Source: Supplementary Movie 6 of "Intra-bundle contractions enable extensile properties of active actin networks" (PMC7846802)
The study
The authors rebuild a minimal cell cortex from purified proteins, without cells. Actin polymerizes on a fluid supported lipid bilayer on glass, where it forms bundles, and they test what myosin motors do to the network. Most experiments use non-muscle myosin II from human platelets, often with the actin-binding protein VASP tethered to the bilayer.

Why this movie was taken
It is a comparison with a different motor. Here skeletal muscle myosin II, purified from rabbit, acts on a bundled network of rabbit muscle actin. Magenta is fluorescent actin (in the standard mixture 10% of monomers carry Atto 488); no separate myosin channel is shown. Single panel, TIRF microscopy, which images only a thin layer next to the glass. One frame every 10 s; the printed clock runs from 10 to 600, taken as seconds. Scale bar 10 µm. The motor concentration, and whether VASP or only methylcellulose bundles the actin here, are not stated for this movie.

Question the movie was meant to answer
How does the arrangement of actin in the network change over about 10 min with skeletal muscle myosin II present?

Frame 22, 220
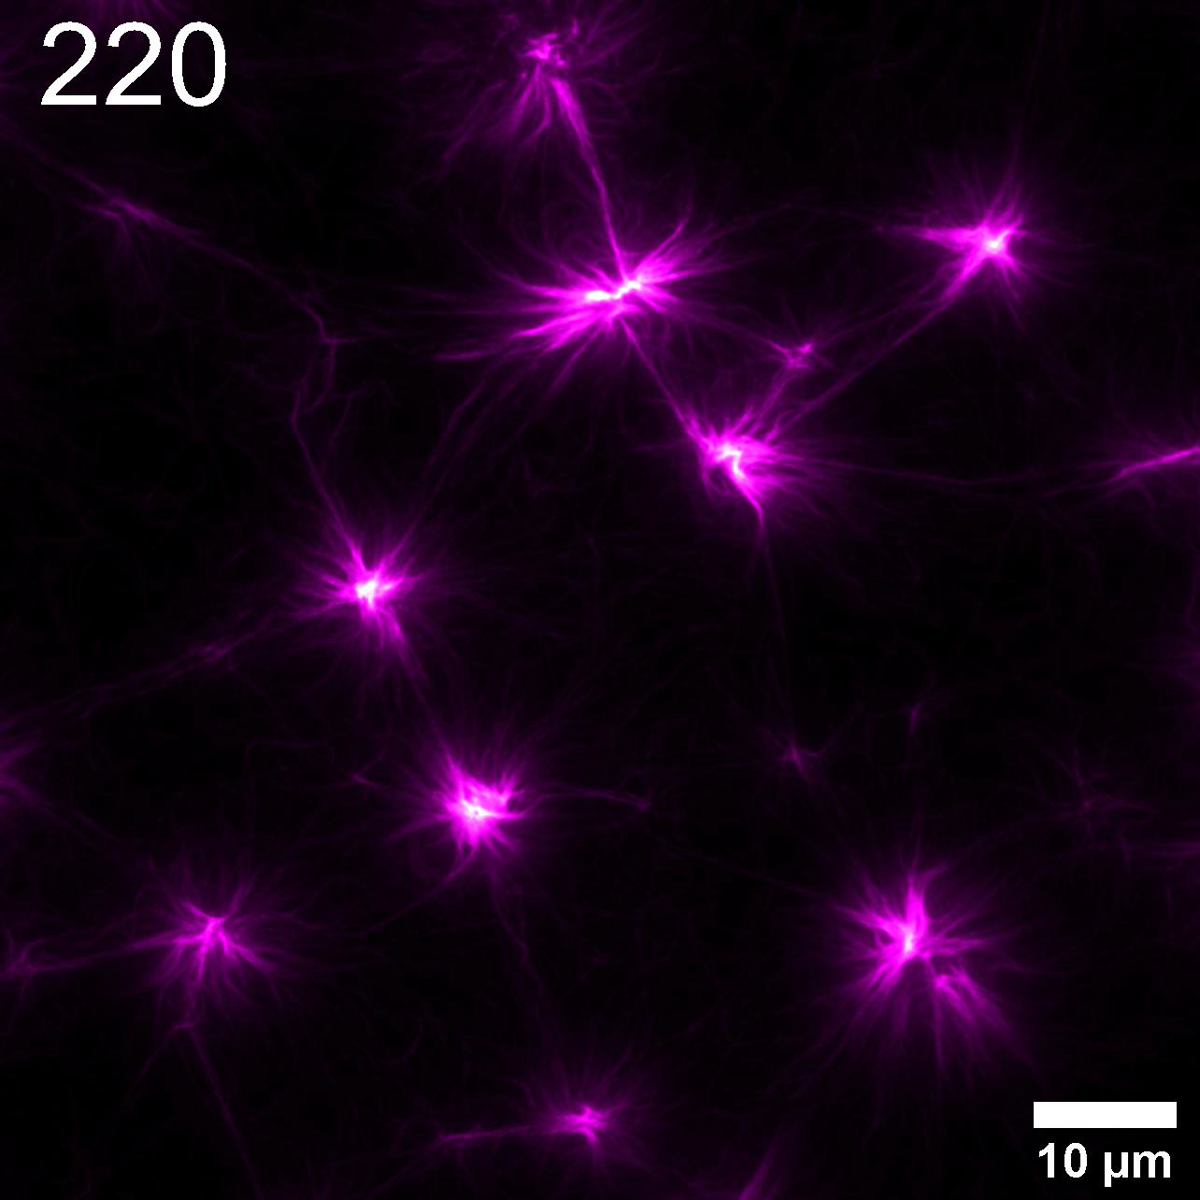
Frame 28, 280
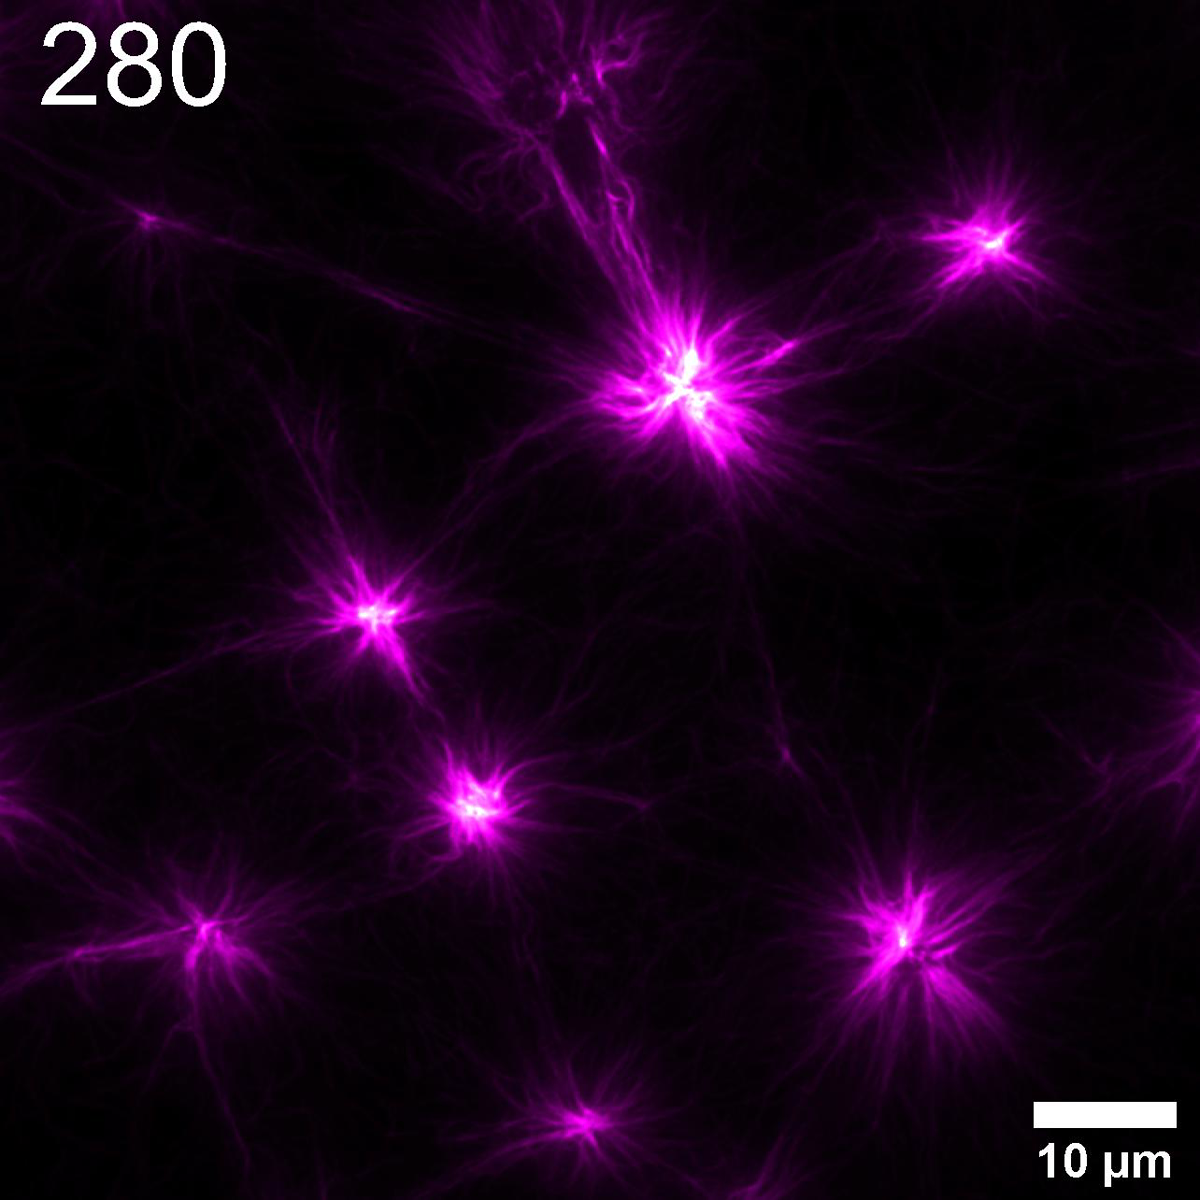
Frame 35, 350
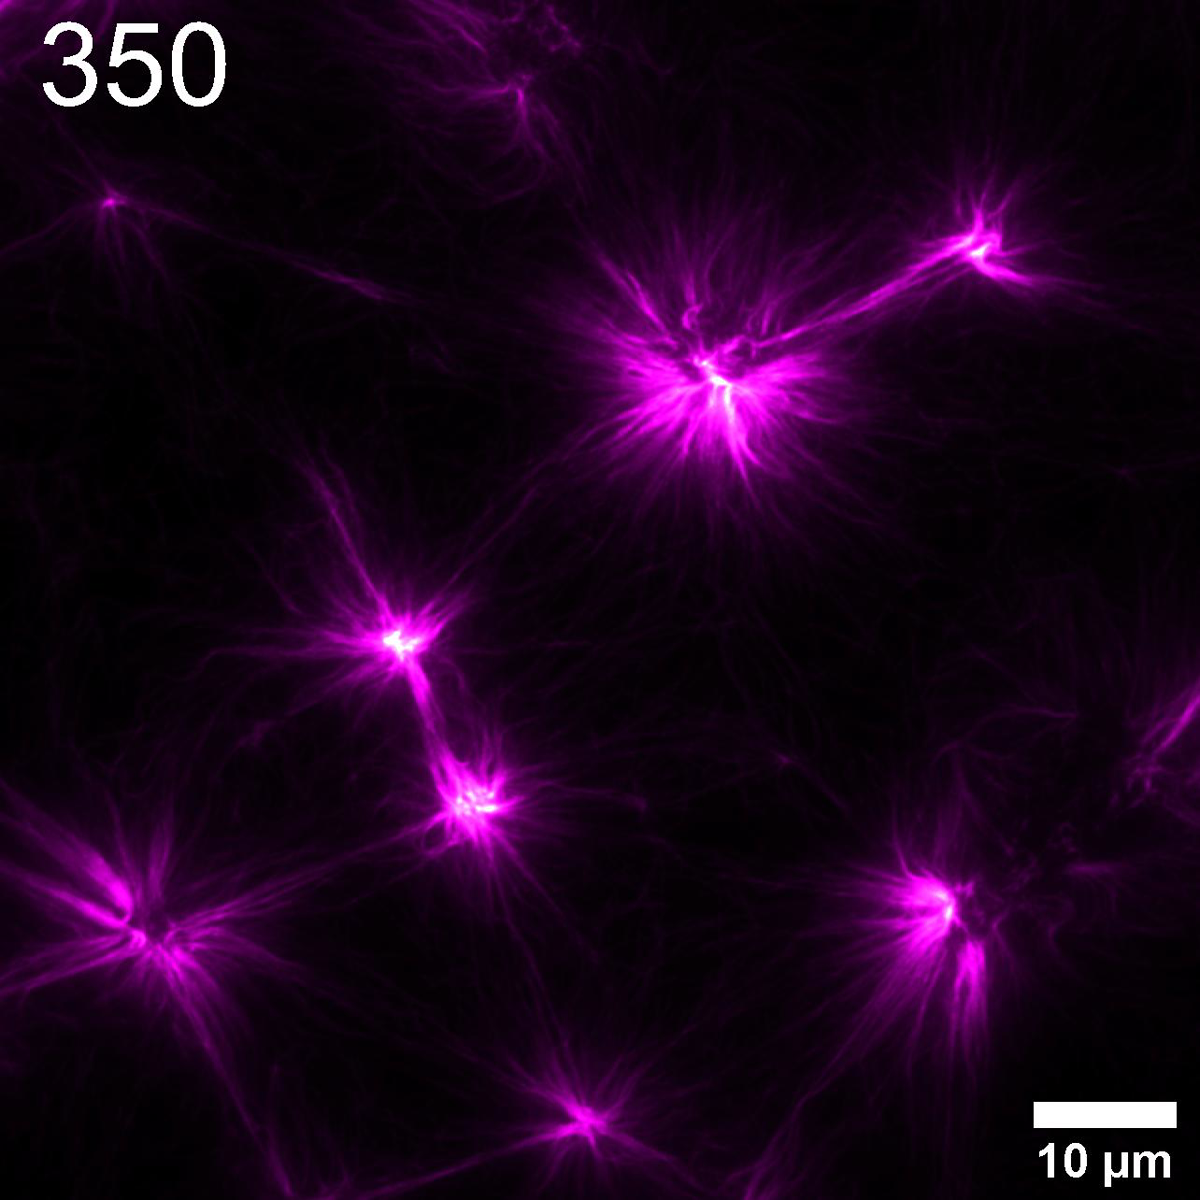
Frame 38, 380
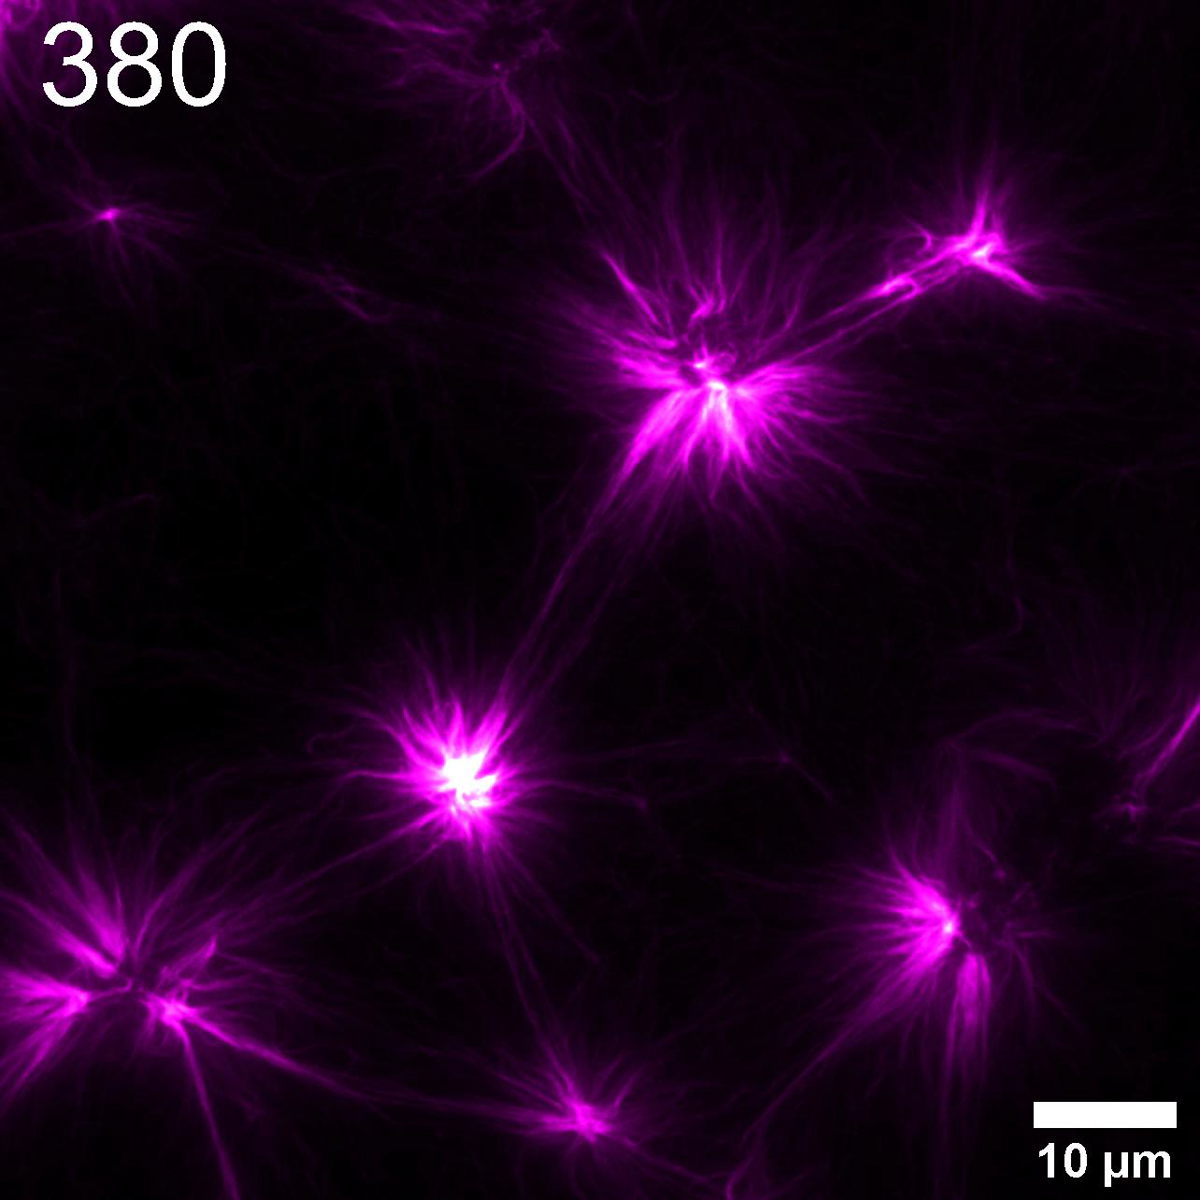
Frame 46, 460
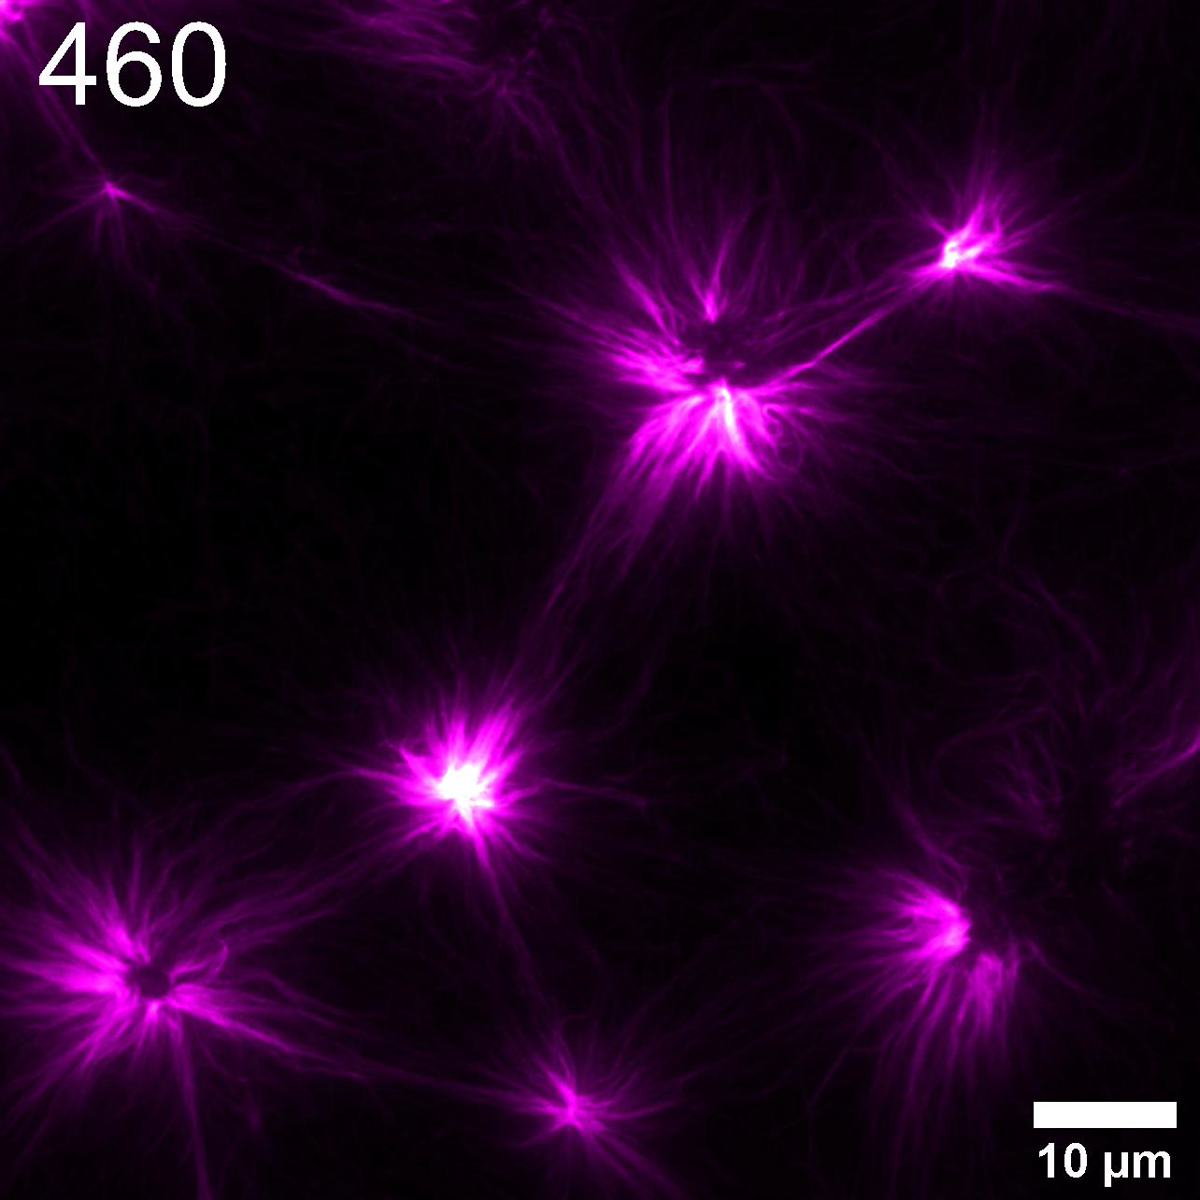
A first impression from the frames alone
Hollow centers recur in several large asters, a possible late stage of aster maturation. Seen: four large asters end as fans or rims around an actin-poor center. The top aster becomes a splayed rim with no core. The hub opens a dark hole that widens. The lower-left fans close around a dark center. The lower-right aster becomes a one-sided fan facing a large dark void, with curved bundles on the far side. The notes treat only the hub and lower-left centers as a shared puzzle. Inference: opening may be a common fate of large asters. Myosin could crowd actin out, barbed ends could be pulled outward, filaments could be severed in the core, or the core could lift out of the TIRF layer. An outward-facing ring would be a different end state from a contracted clump.

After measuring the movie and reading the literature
Two of five large actin asters turn hollow
In one field of an actin network driven by muscle myosin, two of five large star-shaped clusters lost visible actin from their middle while their spokes stayed bright, but an equally actin-rich cluster stayed filled until near the end, so a hollow centre does not follow simply from being large.

The tests that would explain dark aster centres, a myosin channel, a z-stack and a polarity marker, do not exist for this movie, and there is no second skeletal-myosin field. What can be settled is how often centres darken.

Of the four asters named by the first reader, two hollow clearly. The lower-left one is cleanest: after mergers near frames 34 and 37-38, spokes surround a closed dark core from about frame 40. Its core falls from 105 to 49 by frame 60 with a rim near 180-260, and an unseeded closed-basin detector finds it in some, not all, later frames. The hub is bright at its merger in frame 28 and hollow only from the mid-40s, core below 100 against a rim above 200. Its hole does not widen steadily.

The other two differ. The top aster loses core and rim together as its cable tears: it disperses. The lower-right aster keeps a bright inner tip; the dark area beside it was already dim at frame 28.

A fifth large aster, in the centre, speaks against a common fate. It holds more visible actin than the lower-left aster and about as much as the hub, also merged at frames 37-38, and keeps a bright core through frame 56. It begins to split in the last four frames, so delay cannot be excluded. The count is 2 of 5. Merger is not enough either: earlier mergers at the hub and lower right left filled centres.

The darkening is not drift, repeated frames or global dimming. Its cause is untested. I favour a core of compacted myosin and contracted material that crowds actin out or sits above the TIRF layer, about even odds. Rim spokes are nearly stationary once holes exist, which argues against sustained outward hauling. Against my reading, hub strands drift outward before they vanish, the light on the hole floor may be glare, and its texture resembles the rim's. Tearing or severing is a serious rival. A test of spoke convergence failed its controls and is discarded. Outward barbed ends have no support.

The paper prints the hub's hole in Supplementary Fig. 5 at 600 s but describes only 'clusters with a visible center'. The nearest opened paper, PMC9999349, already reports asters with dense myosin centres on bilayers; only the late opening is left as new. The most relevant title, PMC7065884, could not be opened. This is a real, small, unreplicated feature of a known organisation.

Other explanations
1. In-plane crowding by myosin alone: about 22%, a branch of the best explanation. For: known myosin-dense centres. Against: no myosin image; hub hole is irregular and several µm wide.
2. Lift-off of a dense core alone: about 23%, the other branch (the remaining 5% is both). For: TIRF would hide it. Against: never seen directly; floor light may be glare.
3. Severing, disassembly, or tearing open by opposed cables: about 33%. For: cables tear and the top aster loses both core and rim; ragged strands drift outward and vanish before the hub hole forms; the source paper says skeletal myosin can rupture bundles. Against: the lower-left hole is closed and rim spokes then stay still.
4. Barbed ends turned outward: about 5%. No polarity marker. In the paper's non-muscle networks capping protein lies at cluster centres, the opposite direction, with a different motor.
5. Optical or display artefact: about 12%. Drift, duplication and global dimming are excluded, and neighbours stay bright and sharp in the same frames. Local bleaching of dense cores is disfavoured by the filled central aster but not excluded.

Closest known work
Nearest opened: PMC9999349 (passages). Same: myosin II makes asters with 'dense myosin centers' from actin on a supported bilayer, and F-actin signal falls, attributed to bundling, compaction and removal from the membrane. Differs: ezrin linkage and other lipids; the passages read do not describe a filled aster later opening to a ring. What is left as new is only that late change, seen in 2 of 5 large asters in one field.
PMC7616522 (opened, passages): skeletal myosin II on membrane-tethered actin, TIRF, asters at 15 min with myosin imaged. No hollowing in the passages read.
PMC9678364 (opened, passages): simulations and T cells; fast treadmilling with low myosin favours actin rings, high myosin gives clusters. Whole-network rings, not radial asters.
PMC3388086 (opened, opening passages): contraction of crosslinked actin by myosin; no hollow stage in the passages read.
PMC4377546 (opened for 'aster', no relevant passage).
PMC7065884 (Das 2020, stratification and steric hindrance in compact actomyosin asters): not openable. Its title makes it the likeliest prior account of the mechanism; untested.

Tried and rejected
'Four hollow asters': 2 of 4 hold. 'Common fate of large asters': 2 of 5, with a filled counter-example of equal actin content. Merger or cable rupture as the trigger: withdrawn, since other mergers left filled centres.
Spoke-convergence test: rejected because controls failed. Filled asters gave deviations of 29 deg, worse than hollow ones (13-20 deg); the fitted centre of the filled central aster was about 2 µm off; an empty gap gave 7 deg. Fits at the lower-right void gave 29-36 deg and inconsistent points; hub f50 converged on the bright rim.
Hole-floor texture: no difference from the rim. Hub merger budget: within 2 µm 1,030k to 792k from f28 to f29, annulus 5,747k to 5,319k then 6,096k by f35; clipped pixels make it inconclusive. Widening of the hub hole: no steady trend. The first core measure of the central aster used wrong coordinates and was redone.

